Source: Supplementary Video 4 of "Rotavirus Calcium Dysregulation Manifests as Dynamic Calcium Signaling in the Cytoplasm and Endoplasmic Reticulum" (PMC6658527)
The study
The authors make cell lines and human intestinal enteroids that stably express genetically encoded calcium sensors, infect them with rotavirus, and film calcium in living cells over many hours.

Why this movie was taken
To follow calcium and viral protein production in the same cells, at different virus doses. Confluent MA104 cells (African green monkey kidney) express the cytosolic calcium sensor GCaMP5G (green, brighter when calcium rises). They were mock-inoculated or infected with SA11cl3-mRuby3, a recombinant rotavirus that makes the red protein mRuby3 from its NSP3 gene, so red reports viral protein synthesis; green and red overlap as yellow. Four panels, each a separate field, without treatment labels; the paper used mock and multiplicities of infection of 0.1, 1 and 10, but which panel is which is not stated. Widefield epifluorescence, 1 image per 2 min, about 2 to 18 h after infection. The printed clock (0.0 to 15.9 hours) counts from the start of filming, not from infection. Scale bars 50 µm.

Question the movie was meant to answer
How does cytosolic calcium behave over time in each condition, and how does it relate to the red viral reporter and to virus dose?

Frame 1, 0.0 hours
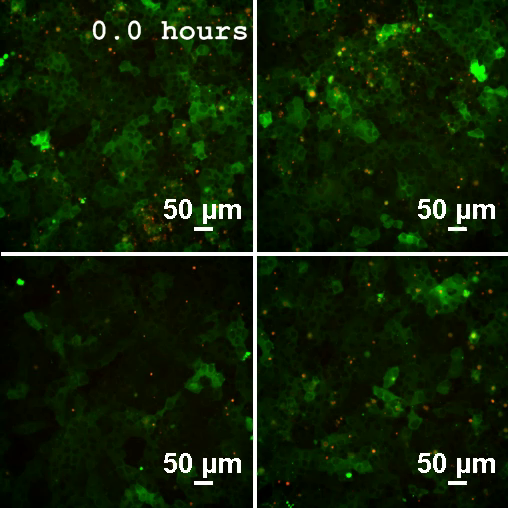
These MA104 cells form a confluent epithelial sheet that is still close to rest, about 2 h after inoculation. Resting epithelial cells generally hold cytosolic calcium near 100 nM, thousands of times below the medium, by pumping it out across the plasma membrane and into the ER. From other work, rotavirus undermines this: its NSP4 protein forms a calcium-conducting channel in the ER, and the emptying store opens calcium entry at the cell surface. The experiment asks when that disturbance appears relative to viral protein synthesis, and how dose changes it.

In all four fields most cells show dim GCaMP5G in the cytoplasm around darker nuclei, as expected for low calcium and a largely nucleus-excluded sensor. Scattered cells and small clusters are much brighter. One frame cannot separate high calcium from high sensor expression, though neighbouring groups of similar brightness probably include sister cells carrying more sensor; a few compact, very bright cells may be stressed or dying.

No cell has a cytoplasm filled with mRuby3. The red specks are smaller than cells and occur in every field, including whichever is mock, so they are probably autofluorescent granules or debris. Viral protein is therefore not yet detectable, and nothing here identifies the doses.

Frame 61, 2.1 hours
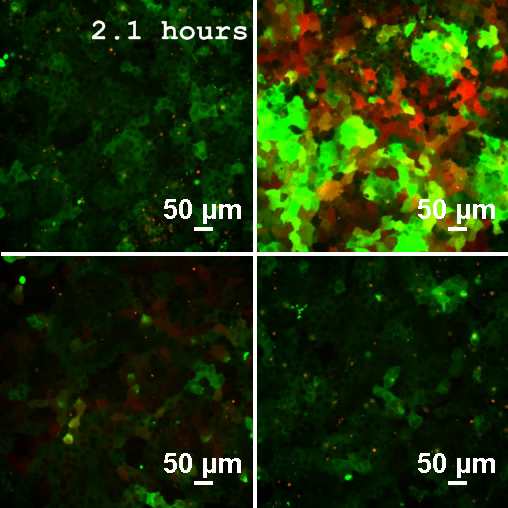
About 4 h after infection, the upper-right sheet has moved from rest into viral protein synthesis and strong calcium signalling. Cytoplasmic mRuby3 is clear by about 0.7 h, covers about two thirds of the sheet by 1.3 h and nearly all of it, mostly faintly, by 2.1 h. One large cell gains mRuby3 first, then fires calcium spikes at 1.0, 1.3, 1.4 and 1.7 h, each over within about 2–4 min, before firing almost continuously from 1.8 h. Infected cells therefore start with short, reversible bursts; NSP4-driven ER leak and calcium entry probably power them.

The calcium also crosses cell borders. Rounded patches about 125–170 µm across light from 1.1 h, including many cells without visible mRuby3; one at 1.3 h is centred on that large cell. Each appears in a single image, so it lasts under 4 min. That suggests intercellular waves; in later studies infected cells release ADP, which acts on P2Y1 receptors of neighbours (PMC10790754).

The lower-left sheet follows: faint mRuby3 by about 1.4–1.5 h, and a first wave about 100 µm across at 1.5 h around a weakly mRuby3-positive group, which fires again at 1.7, 1.8 and 2.0 h. Its weaker reporter fits a lower dose. The other two sheets stay near rest, with brief firing in single cells or small clusters, and could be mock or the lowest dose.

Some clusters bright at 0.0 h dim within minutes, so those were transients rather than extra sensor.

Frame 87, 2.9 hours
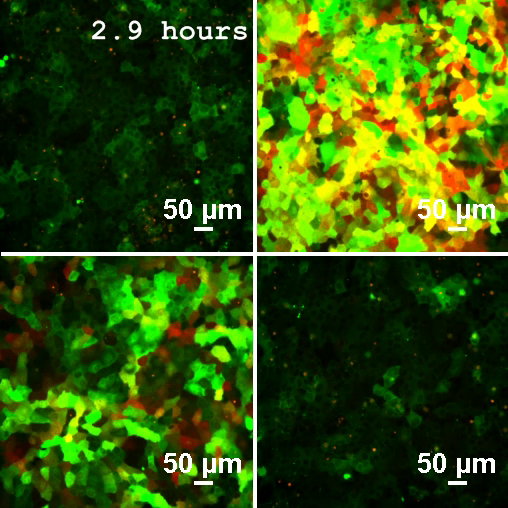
The lower-left sheet now enters its sheet-wide calcium phase, roughly 0.7 h after the upper-right one. Its mRuby3 appeared first, which fits viral proteins, NSP4 among them, building up before calcium control fails, and the lag fits a lower dose: fewer genomes per cell take longer to make enough protein.

Its waves, still small at 2.1 h, reach about 250 µm across by 2.4 h, and at 2.5 h several together light more than a third of the sheet. They include cells without visible mRuby3 around a few that have it. Almost all of this light is gone in the next image, 2 min later, so these are short pulses that neighbours quickly clear, as expected of intercellular waves. By 2.8–2.9 h the pattern is a finer mosaic that changes from image to image, probably because many infected cells now fire on their own schedules.

In the upper-right sheet mRuby3 and high GCaMP5G increasingly coincide, yet strongly mRuby3-positive cells with low calcium persist in both sheets, so reporter level does not set calcium at each moment.

The other two sheets show only brief, isolated transients and no clear cytoplasmic mRuby3, so they still cannot be told apart.

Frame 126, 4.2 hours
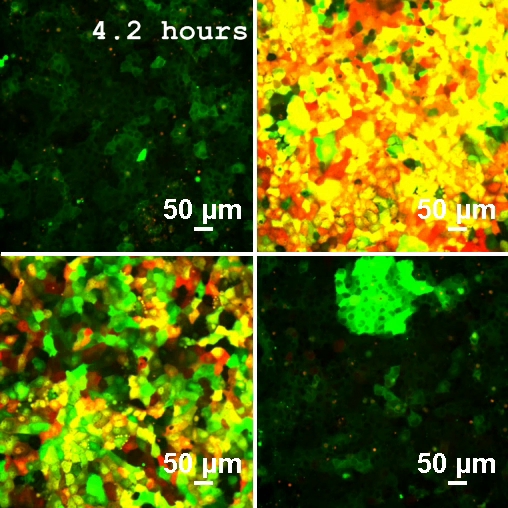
The lower-right sheet now shows that it is infected, probably at the lowest dose: a few cells have faint cytoplasmic mRuby3 by about 3.6–3.8 h. At 4.2 h a patch more than 200 µm across lights together and is seen in one image only, absent 2 min earlier. It encloses two cells that already carry faint mRuby3, while the many others show none and keep dark nuclei. One of those two is probably the source, and an intercellular signal, probably ADP, recruits its uninfected neighbours. In the upper-left sheet only single cells or small clusters fire and no mRuby3 appears, so this is probably the mock.

In the lower-left sheet mRuby3 catches up with calcium, and individual cells still rise and fall. From about 3.7 h small round bodies carrying both signals appear on and between cells, probably membrane blebs. From about 3.9 h some infected cells there lose most of their mRuby3 within about 20 min, too fast for protein turnover, so they have probably ruptured or pulled away.

In the upper-right sheet most cells combine mRuby3 with high GCaMP5G, and image-to-image changes fall to less than half their peak at 2.4 h. That suggests more sustained calcium elevation, although most cells still vary. Some cells there are rounding, consistent with cytopathic effect.

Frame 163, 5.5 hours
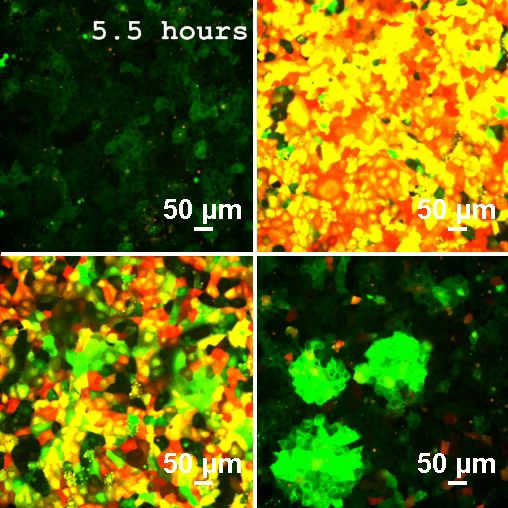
The lowest-dose sheet (lower right) now shows how a few infected cells agitate many uninfected ones. Patches, mostly 100–250 µm across and one over 300 µm at 5.1 h, light and are usually gone within 2–4 min; three are lit at 5.5 h. The site of the 4.2 h wave fires again and again, at intervals of only minutes, around the two mRuby3-positive cells inside it. One of them holds calcium high almost without a break from about 4.4 h while its neighbours clear theirs after each pulse. At about 5.3 h it breaks into small blebs and loses most of its mRuby3, so one source goes from first wave to collapse in little more than an hour. Most recruited cells never show mRuby3 here, so they are probably answering ADP. The patches' limited size fits a signal that dilutes or degrades with distance. Several mRuby3-positive cells stay calcium-low, so infected cells emit intermittently or start later.

In the lower-left sheet calcium keeps changing, blebs persist and more infected cells collapse, opening gaps. In the upper-right sheet nearly all cells carry mRuby3, and GCaMP5G falls slightly from 3.7 to about 5 h as cells swing up and down more between images. Calcium there has partly recovered into oscillation rather than locking high. The upper-left sheet stays quiet, supporting mock.

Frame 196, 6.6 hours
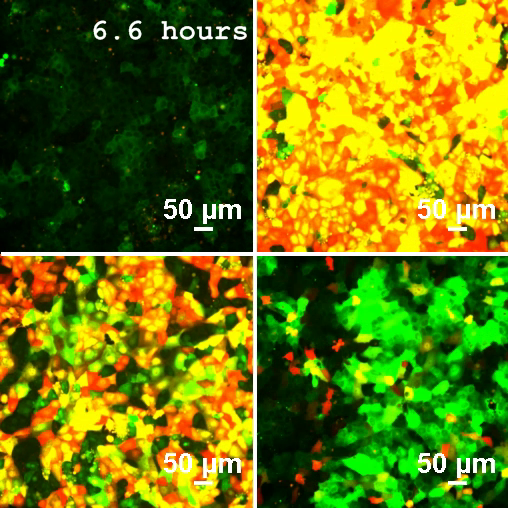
The lowest-dose sheet (lower right) passes from isolated calcium waves to frequent, overlapping ones. The three patches lit at 5.5 h are gone in the next image, 2 min later. Waves then arise at more sites, and cells without visible mRuby3, which mostly fired a few times an hour, approach about six times an hour, each pulse lasting about 2–4 min. At 6.4 and 6.6 h the patches merge across about half the field, but only about a quarter is lit in some images between, so neighbours still clear calcium after each wave. Meanwhile mRuby3 brightens and reaches about a tenth of the area, so more emitters with overlapping ranges probably explain the merging; each signal need not travel farther. The new positives are probably late starters from the original inoculum, since about 8.5 h after infection is early for a second round.

A small cluster of mRuby3-positive cells swings between low and high every few minutes throughout. Infected cells can therefore still clear calcium between bursts despite ongoing NSP4 stress.

In the lower-left sheet mRuby3 keeps accumulating while dim gaps open where infected cells stood earlier. In the upper-right sheet the reporter has nearly levelled off near saturation, and many cells still oscillate. The probable mock shows only brief firing in one or a few cells, so isolated transients do not need infection.

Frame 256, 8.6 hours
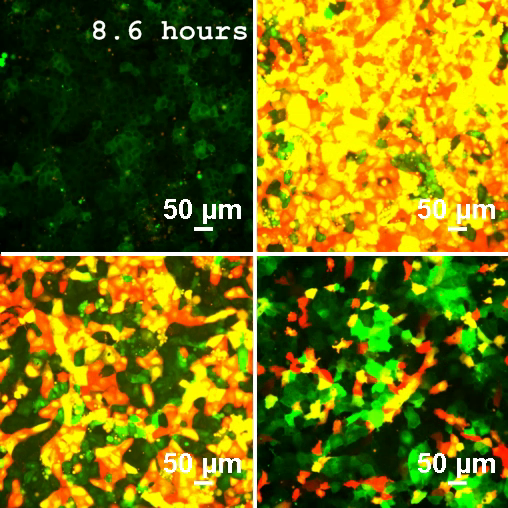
At the lowest dose (lower right), infection spreads through the sheet while waves keep recurring at a steady, high rate. Cells without visible mRuby3 each fire about six times an hour in pulses of roughly 2–4 min, and about 40% of their area is lit at any moment, so uninfected cells clear their calcium and still answer the next wave. Individual patches become smaller on average, probably because more emitters fire out of step and mRuby3-positive cells now interrupt the sheet. The mRuby3-positive area rises from about 11% to 25%, its steepest increase. A central group fires every few minutes while its mRuby3 climbs, so these infected cells are not locked high.

In the lower-left sheet, mRuby3-positive cells form elongated strands around dim areas. Most of these dim areas, over 80% by 8.6 h, held strongly mRuby3-positive cells earlier, so they are mainly gaps left by infected cells that collapsed or retracted. Fewer cells escaped than the third expected at a multiplicity of 1, so the effective dose may have been higher.

In the upper-right sheet, oscillations continue but weaken, and dim clusters studded with bleb-like bodies become more numerous, perhaps because injured cells leak cytosolic protein. The probable mock shows only transients in single cells or small clusters.

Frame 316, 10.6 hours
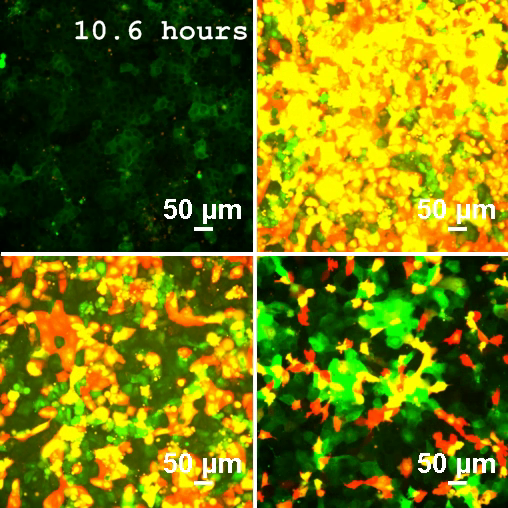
The lower-left sheet goes on losing its structure after making viral protein. Its long mRuby3-positive strands shorten and break into round cells and beads, while dim spaces widen where strands had been, which shows retraction and cytopathic rounding. Their rising, featureless haze could be leaked protein or out-of-focus light from rounded cells. Calcium swings there have become rare in most cells. In the upper-right sheet, image-to-image changes fall by about half as GCaMP5G rises: many cells are passing from oscillation to sustained elevation, so calcium clearance is probably being overwhelmed. Saturation cannot explain it alone, because most of the sheet is still below saturation.

At the lowest dose, waves continue at about five pulses an hour in cells without visible mRuby3. Within the central mRuby3-positive strand, cells differ: one arm fires sharp spikes about nine times an hour and returns to low calcium between them, while the opposite end is high most of the time with only brief dips. Infected cells thus still cycle, but some spend longer in the high state. The mRuby3-positive area grows only slowly, from about 25% to 30%, giving no sign of a large second round.

The probable mock still shows only brief firing, confined to one or a few cells.

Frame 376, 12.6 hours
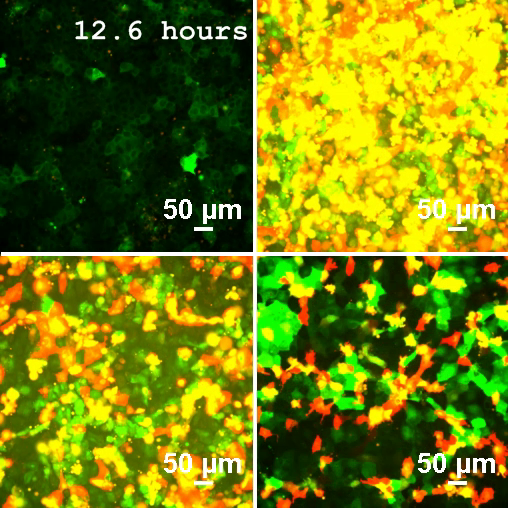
At the lowest dose, infected cells still restart waves about 14.6 h after inoculation, and their uninfected neighbours still recover after each one, firing about five times an hour in pulses of a few minutes. In the central mRuby3-positive strand, one arm goes on spiking and recovering within minutes, so calcium clearance can survive hours of viral protein synthesis. Other cells are losing it: in the middle of the strand calcium falls back less and less between spikes, and the opposite arm, which still dipped briefly until about 12.1 h, then stays high without a break. Some infected cells turn lumpy, probably early blebbing. New mRuby3-positive cells appear only in a trickle, about a dozen in this field; progeny may remain cell-bound or lack the trypsin activation rotavirus needs to spread (PMC10790754).

In the lower-left sheet, a broad infected mass breaks up, and some of its cells gain high GCaMP5G. In the upper-right sheet, image-to-image changes fall by about two thirds while more rounded cells show both signals strongly, fitting failing calcium control, though rounding also thickens cells and raises brightness. The probable mock's firing stays confined to single cells or small clusters.

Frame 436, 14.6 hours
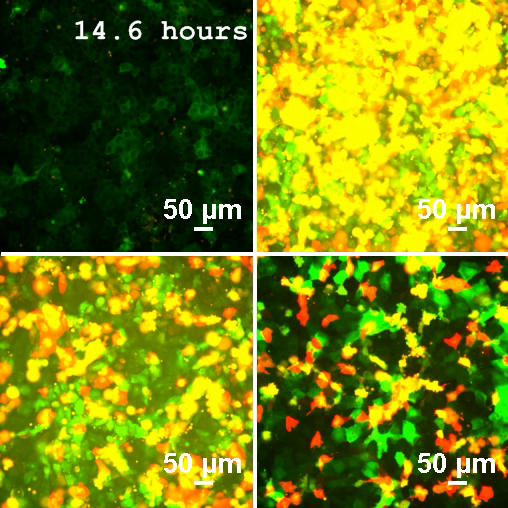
At the lowest dose (lower right), some infected cells pass from calcium cycling to structural collapse about 16 h after inoculation. The upper arm of the central strand spikes and recovers within minutes until about 13.7 h, then stays high for about 20 min. From 14.1 h it loses about three quarters of its mRuby3 within roughly 20 min, along with GCaMP5G, and by 14.6 h a beaded, mRuby3-positive chain borders a dim gap. Loss of two cytosolic proteins together suggests ruptured or retracted cells. Calcium overload probably contributes by activating proteases and weakening the cortical cytoskeleton; in infected MA104 cells, calcium chelation partly reverses actin disruption (PMC3474729). This sequence cannot prove cause, and the opposite arm stays calcium-high throughout this interval without collapsing.

Neighbours without mRuby3 still cycle, about four pulses an hour, each cleared within minutes. A few cells newly show mRuby3, perhaps late starters or limited second-round infection.

In the lower-left sheet, remaining strands round up and fragment. In the upper-right sheet, rounded cells carry both signals and image-to-image changes almost stop, even where the signal is not saturated, consistent with sustained elevation or dying cells. The probable mock stays intact, with only brief firing in one or a few cells.

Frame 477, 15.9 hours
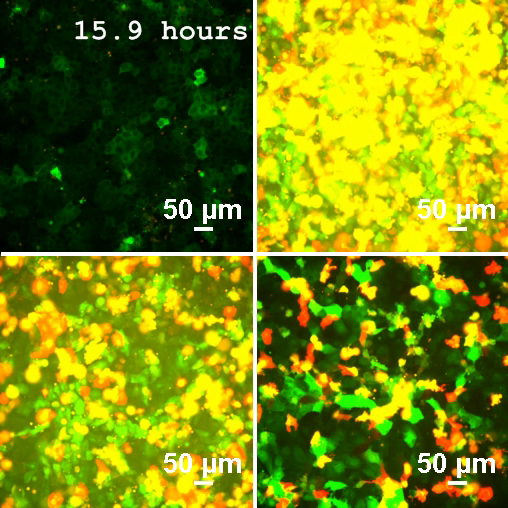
At the lowest dose (lower right), infected cells still trigger waves about 18 h after inoculation, and neighbours still recover, each firing about four times an hour in pulses of 2–3 min. Patches keep forming at changing sites around mRuby3-positive cells. The central strand's lower arm, calcium-high since about 12.2 h, drops for about 10 min at 14.7–14.9 h and then returns to high, so even a long-overloaded infected cell can briefly recover. The collapsed upper arm dims further, its remaining mRuby3 falling more than its GCaMP5G, perhaps because ruptured cells keep leaking reporter. A few faint new mRuby3-positive cells suggest late or limited second-round infection.

The two higher-dose sheets are now almost static: rounded, double-positive cells persist and hardly change between images, whereas their cells swung strongly until several hours earlier. Much of both sheets is not saturated, so the oscillations have really stopped there, through sustained overload or death. The probable mock stays intact, with brief firing in single cells or small clusters.

Overall, higher dose probably brings earlier, more widespread viral protein and calcium disturbance. Calcium elevation starts as repeated transients lasting minutes, and waves carry it beyond mRuby3-positive cells. In the densely infected sheets the transients later die out into a fixed, high signal.

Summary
Rotavirus turns a quiet epithelium into a calcium-signalling one as viral protein accumulates. NSP4 probably drives this, by leaking ER calcium and opening calcium entry. Cytoplasmic mRuby3 appears by about 0.7 h in the upper-right sheet, 1.4–1.5 h in the lower-left and 3.6–3.8 h in the lower-right (add about 2 h for time after infection). Collective firing starts within about half an hour of that in each: 1.1, 1.5 and 4.2 h. It comes as pulses of about 2–4 min, in patches that include mRuby3-negative cells.

In the two faster sheets most infected cells oscillate for hours while making mRuby3. In the upper-right, oscillation fades between about 7 and 14 h into a fixed, high signal; in the lower-left it fades earlier, and infected cells collapse from about 3.9 h, leaving the dim gaps. In the slowest infected sheet, scattered mRuby3-positive cells repeatedly agitate neighbours, which recover within minutes and fire about four to six times an hour from 6.6 h to the end. One early source fragments at 5.3 h; a central strand partly collapses at 14.1 h. The upper-left sheet shows no cytoplasmic mRuby3, stays intact and fires only briefly in single cells or small clusters.

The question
The movie answers this partly. Infected sheets show recurring calcium transients, then sustained elevation where infection is densest; the probable mock stays near rest (0.0, 4.2, 6.6, 12.6 and 15.9 h). In each sheet, mRuby3 appears shortly before widespread calcium change, but the two do not track cell by cell: strongly mRuby3-positive cells can be calcium-low, and negative neighbours can be calcium-high (lower right, 4.2–6.6 h). Cells of the later central strand already fire at 5.3–6 h, before their own mRuby3 appears, probably as recipients of waves. Dose dependence is plausible but circular, because I ranked the unlabelled doses by these responses. One image per 2 min blurs pulse timing, and saturation hides part, not all, of the late dynamics.

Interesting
1. Rounded patches of mRuby3-negative cells, up to about 200–300 µm across, fire around sparse infected cells and are often gone in the next image (4.2, 5.5 and 6.6 h). This suggests a diffusible signal that extends infection's effect to uninfected tissue; other work identifies ADP acting on P2Y1 receptors (PMC10790754). I am confident of the patches, less so of the messenger here. Test with apyrase, P2Y1 antagonists and gap-junction blockers.

2. Infected cells still clear calcium between spikes after hours of mRuby3 synthesis, in the dense sheets too, and lose that ability gradually. NSP4 stress need not lock calcium high at once. I am fairly confident, though rounding and haze also raise the late signal. Track cells at lower exposure with an ER calcium sensor, and vary NSP4 level or block store-operated entry.

3. In the lower-right strand, one arm goes from spiking to about 20 min of continuous high calcium, then loses most of its mRuby3 within about 20 min from 14.1 h. Another arm stays high for over two hours without collapsing, so sustained calcium alone does not set the moment. Calcium-activated proteases weakening the cortical cytoskeleton are a guess; calcium chelation or NSP4 silencing partly reverses actin disruption in infected MA104 cells (PMC3474729). Test with BAPTA-AM or calpain and caspase inhibitors alongside a death dye, checking that viral protein synthesis is unchanged.

